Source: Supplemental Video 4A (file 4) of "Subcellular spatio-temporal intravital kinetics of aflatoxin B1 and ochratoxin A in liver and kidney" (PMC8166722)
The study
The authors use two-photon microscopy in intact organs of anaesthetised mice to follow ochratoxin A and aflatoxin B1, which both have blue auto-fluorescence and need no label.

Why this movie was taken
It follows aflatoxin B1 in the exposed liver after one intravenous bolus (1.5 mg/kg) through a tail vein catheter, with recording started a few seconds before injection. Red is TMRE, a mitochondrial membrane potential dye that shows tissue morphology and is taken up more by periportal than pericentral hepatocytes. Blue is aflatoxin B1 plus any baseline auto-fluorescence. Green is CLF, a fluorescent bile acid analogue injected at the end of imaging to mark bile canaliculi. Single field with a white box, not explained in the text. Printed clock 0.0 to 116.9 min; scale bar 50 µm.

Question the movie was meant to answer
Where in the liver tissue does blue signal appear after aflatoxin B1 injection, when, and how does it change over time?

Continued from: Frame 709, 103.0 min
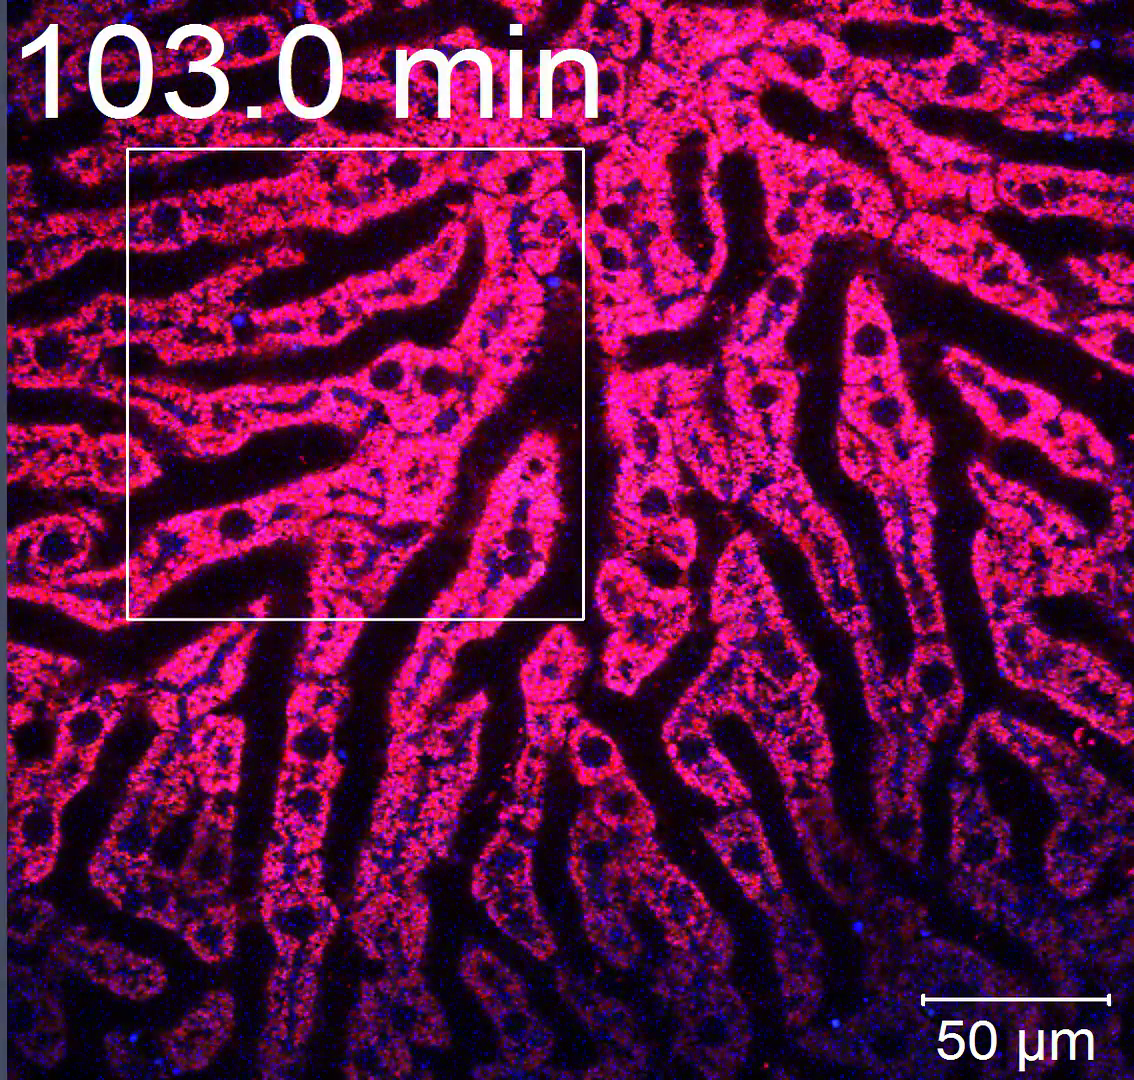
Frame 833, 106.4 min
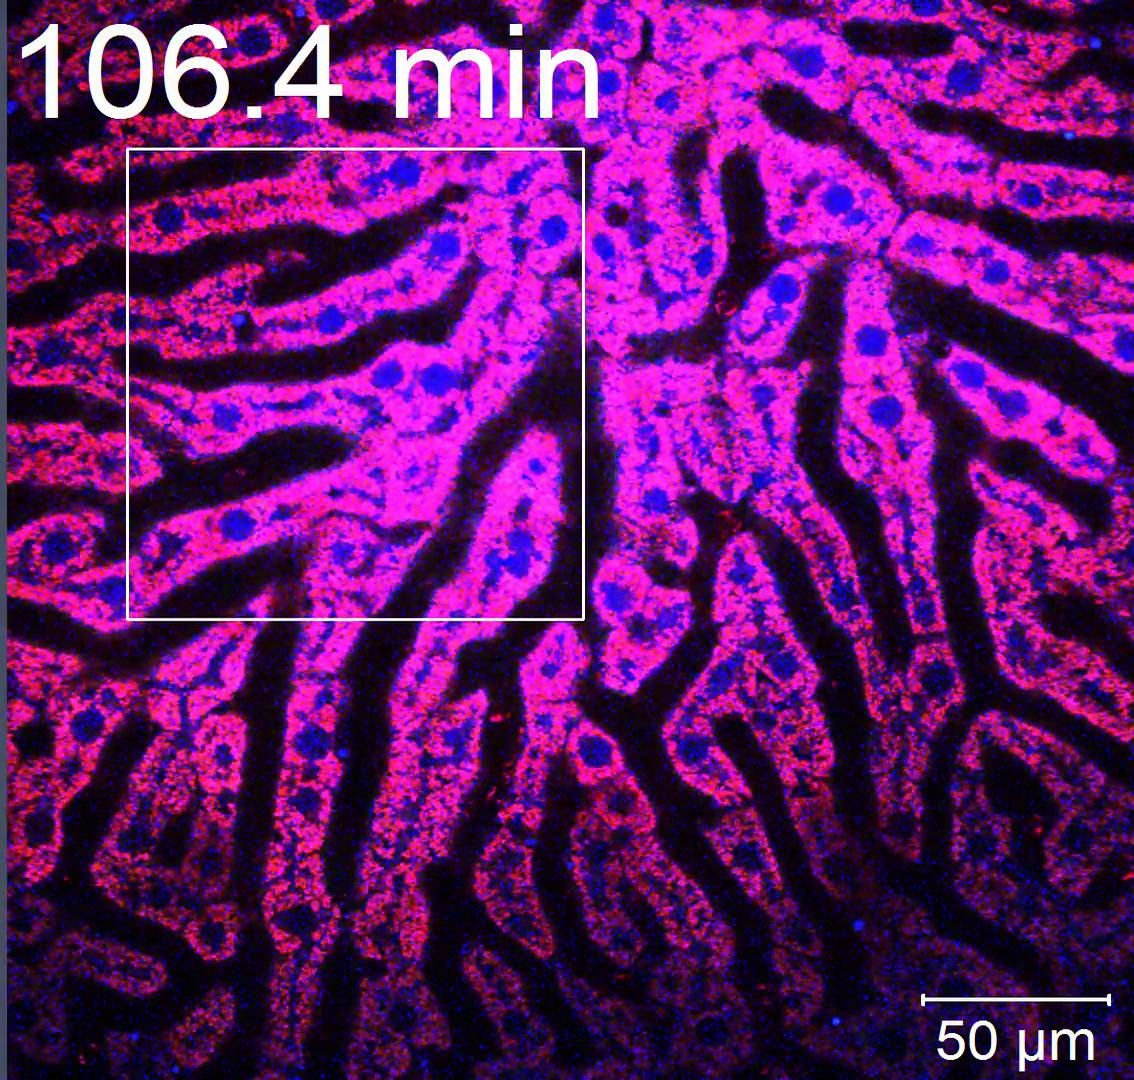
Hepatocytes have begun a second wave of toxin-channel uptake, ending the plateau. Nuclei and cytoplasm in the central TMRE-rich cords start to climb at about 105.4 min and are rising steeply by 105.7 to 106.4 min. Filled nuclei argue against a mitochondrial NAD(P)H rise, and the steady cords over that minute argue against focus drift. A slight brightening before 105 min came with a change of focal plane that also raised TMRE, so it is probably not uptake.

With no further aflatoxin dose described, residual toxin was probably flushed from the catheter as the line was used for CLF; the earlier displacement may then reflect handling. CLF spilling into this channel is less likely, since CLF does not yet line the sinusoids or fill the tracks.

The signal fades along the cords from where sinusoids converge centrally, and the lowest cords scarcely change. This supports a periportal inlet there: slower delivery apparently lets upstream cells extract most toxin before blood reaches downstream cells. Sinusoids stay nearly toxin-free, consistent with efficient extraction. TMRE remains granular where toxin signal does not mask it, so hepatocytes still take up toxin with polarised mitochondria.

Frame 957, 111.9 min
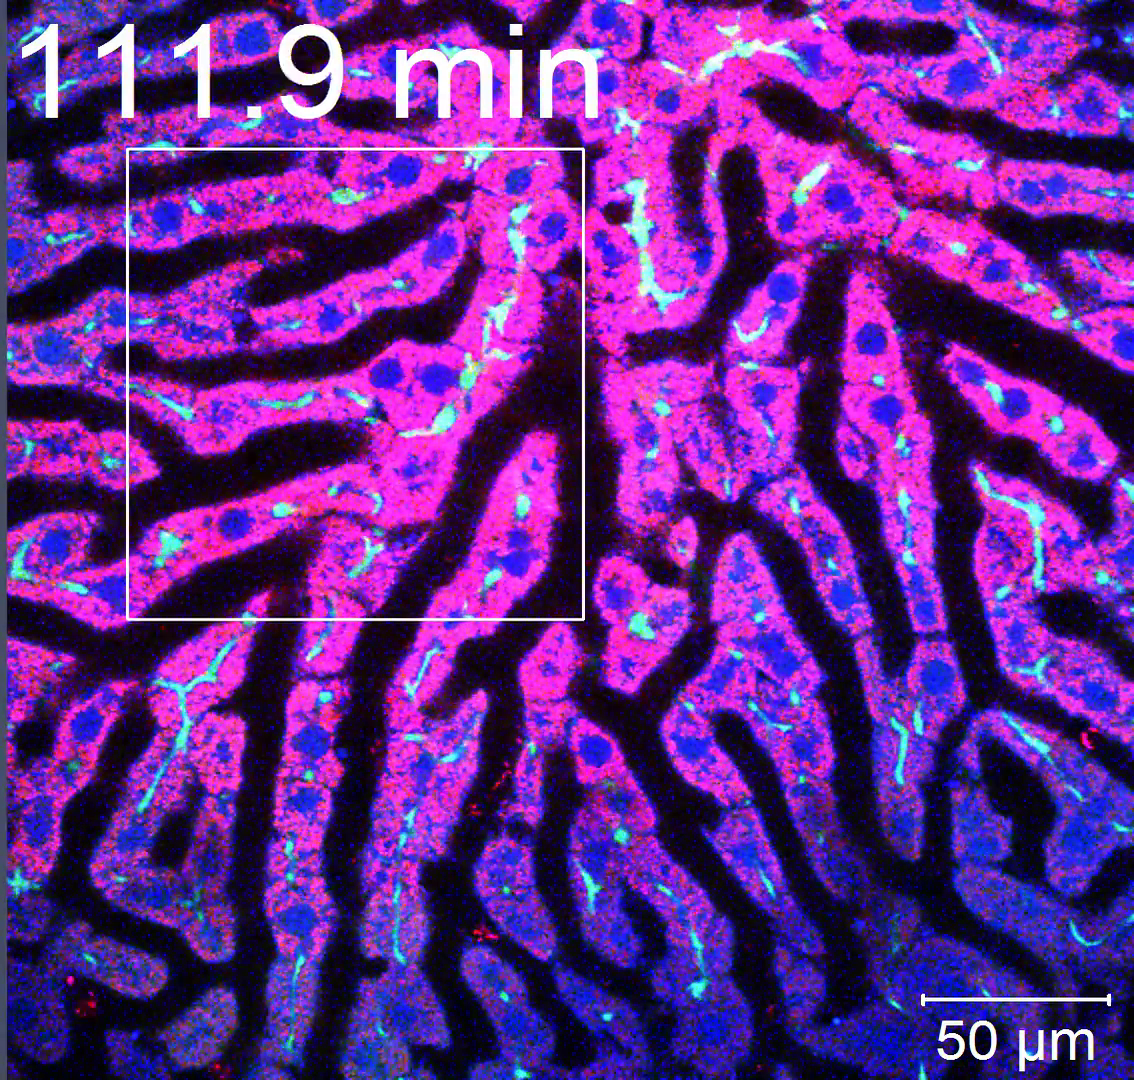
Hepatocytes take CLF from blood and secrete it into bile, while the second aflatoxin wave moves down the cords. CLF reaches the sinusoids by about 106.5 to 106.7 min and outlines the sinusoidal faces of the hepatocytes most sharply near 107 min. It clears from there by about 107.5 to 108 min as the cytoplasm becomes evenly tinted, shows in the first canaliculi between 108.2 and 108.9 min, and fills sharp, branched canaliculi by 111.9 min. Crossing the cell thus takes about two minutes and concentration in bile several more, probably through apical export pumps. Because toxin rose before CLF arrived, residual toxin pushed ahead of it in the catheter remains the best explanation.

Many CLF-filled tracks follow the earlier TMRE-free lines, so those lay at or beside canaliculi. This strengthens the reading that their slowly fading signal after the first bolus was toxin or metabolites in bile; vesicles beside the lumen remain possible. CLF spillover may now obscure toxin in bile.

The TMRE-poor, probably pericentral cords, barely changed at 106.4 min, now brighten strongly, reaching half of their rise about 2 to 4 min after the central cords, which lose a little by then. This repeats the first wave's order, stretched over a longer delay, and supports delayed downstream filling, though zonal metabolism could contribute.

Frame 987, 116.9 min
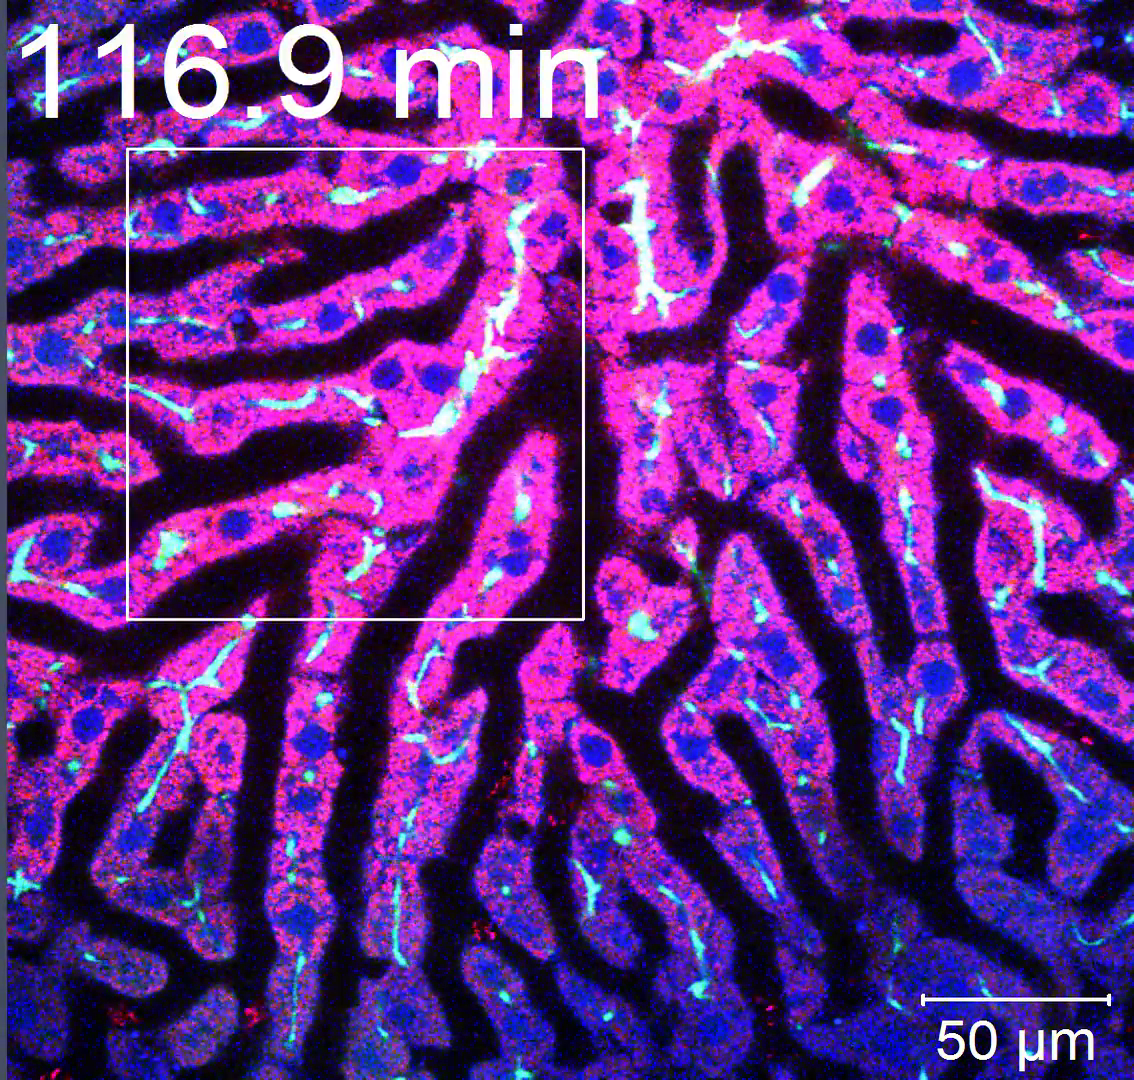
Hepatocytes keep concentrating CLF into bile, and the canaliculi of the TMRE-rich cords around the central inlet brighten most. Their broad, branched lumens intensify from 112.5 to 116.9 min, while the lower cords' canaliculi stay thinner and change less. This fits stronger local secretion or wider lumens near the portal side. Bile leaves the lobule there, but movement of solutes within canaliculi has been reported to be dominated by diffusion, with no measurable directed flow (PMC7527507), so accumulation by downstream flow cannot be assumed.

Signal in these lumens now also reaches the TMRE channel, and the toxin channel brightens in step. That could be intense CLF spilling over or TMRE pumped into bile, so the toxin-channel signal there at this stage cannot prove aflatoxin B1 secretion.

Outside the canaliculi, the second toxin wave has levelled off and cytoplasm begins to dim in both zones. The probable pericentral cords remain strongly toxin-filled in cytoplasm and nuclei. Sinusoids stay nearly toxin-free. Granular TMRE and well-defined canaliculi show no gross loss of mitochondrial polarisation or bile secretion about two hours after the first bolus, although neither tests for DNA damage.

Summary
Hepatocytes extract aflatoxin B1 from sinusoidal blood, hold it reversibly in cytoplasm and nucleus, and clear most of it over about an hour, probably in part into bile. Toxin signal rises from about 0.6 min in the TMRE-rich, probably periportal cords, which are at their highest by about 1.4 min. The TMRE-poor, probably pericentral cords fill later and peak at about 2 to 4 min. Both zones then fade in parallel, to a little under half of the peak rise by 19.5 min and about a quarter by 40.1 min. Tracks between hepatocytes fade more slowly, outshine nuclei from about 14.5 min, and empty between 40 and 101 min.

After the tissue is briefly displaced at 103.0 min, a second toxin wave enters TMRE-rich cords from about 105.4 min and fills TMRE-poor cords over the following minutes. CLF reaches the sinusoids near 106.5 min, crosses hepatocytes, appears in canaliculi by about 108.9 min and brightens there to 116.9 min. These cells therefore still take up solutes and secrete bile. TMRE stays granular, so mitochondria show no gross depolarisation, which does not exclude DNA damage.

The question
The movie answers most of it. Toxin signal appears in hepatocyte cytoplasm and nuclei within a minute of recording, while sinusoids stay nearly toxin-free. It arrives first in TMRE-rich and last in TMRE-poor cords, but the two zones then lose it at about the same rate; the toxin-dominated look of the TMRE-poor cords reflects weak TMRE. Signal nears a plateau by 81.5 to 101.1 min. The 0.0 min frame gives the native baseline.

Biliary export is probable. The tracks were dark before the bolus, hold signal while nuclei and cytoplasm empty, then fade, and lie along canaliculi later marked by CLF. Another paper describes this route, transient nuclear enrichment followed by clearance into bile canaliculi (PMC10567917). Signal alone cannot separate parent toxin, metabolites and bound adducts, the first peak is clipped in the central cords, and zone identity is inferred from TMRE.

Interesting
1. A second toxin wave starts about a minute before CLF is visible, with no second dose described. It is large, with central nuclei approaching the brightness of the first wave. Residual toxin flushed from the catheter probably caused it (moderately confident); an unreported dose is possible, and recirculation or a CLF-related effect is less likely. Flushing with saline, or giving CLF through a separate line, would test this.

2. Toxin filled upstream hepatocytes first and downstream ones later in both waves, with a delay under a minute in the first and about 2 to 4 minutes in the second. Efficient upstream extraction with slower delivery could explain the longer delay; release and recapture or zonal binding may add to it (sequence fairly certain, cause uncertain). Varying dose and infusion rate, inhibiting P450s, and staining for glutamine synthetase to mark pericentral cells would help separate them.

3. Tracks between hepatocytes outlast the nuclear signal, losing about a third of their excess every 20 minutes after 40 min. Toxin or metabolites in bile is the likeliest source (fairly confident); toxin-loaded vesicles beside canaliculi are the main alternative. Small spots along sinusoid walls behave differently, staying bright, and at least two were there before the bolus, so they are probably native fluorescence of stellate or Kupffer cells. Earlier CLF marking, lysosome and cell-type markers, and bile mass spectrometry would test these.

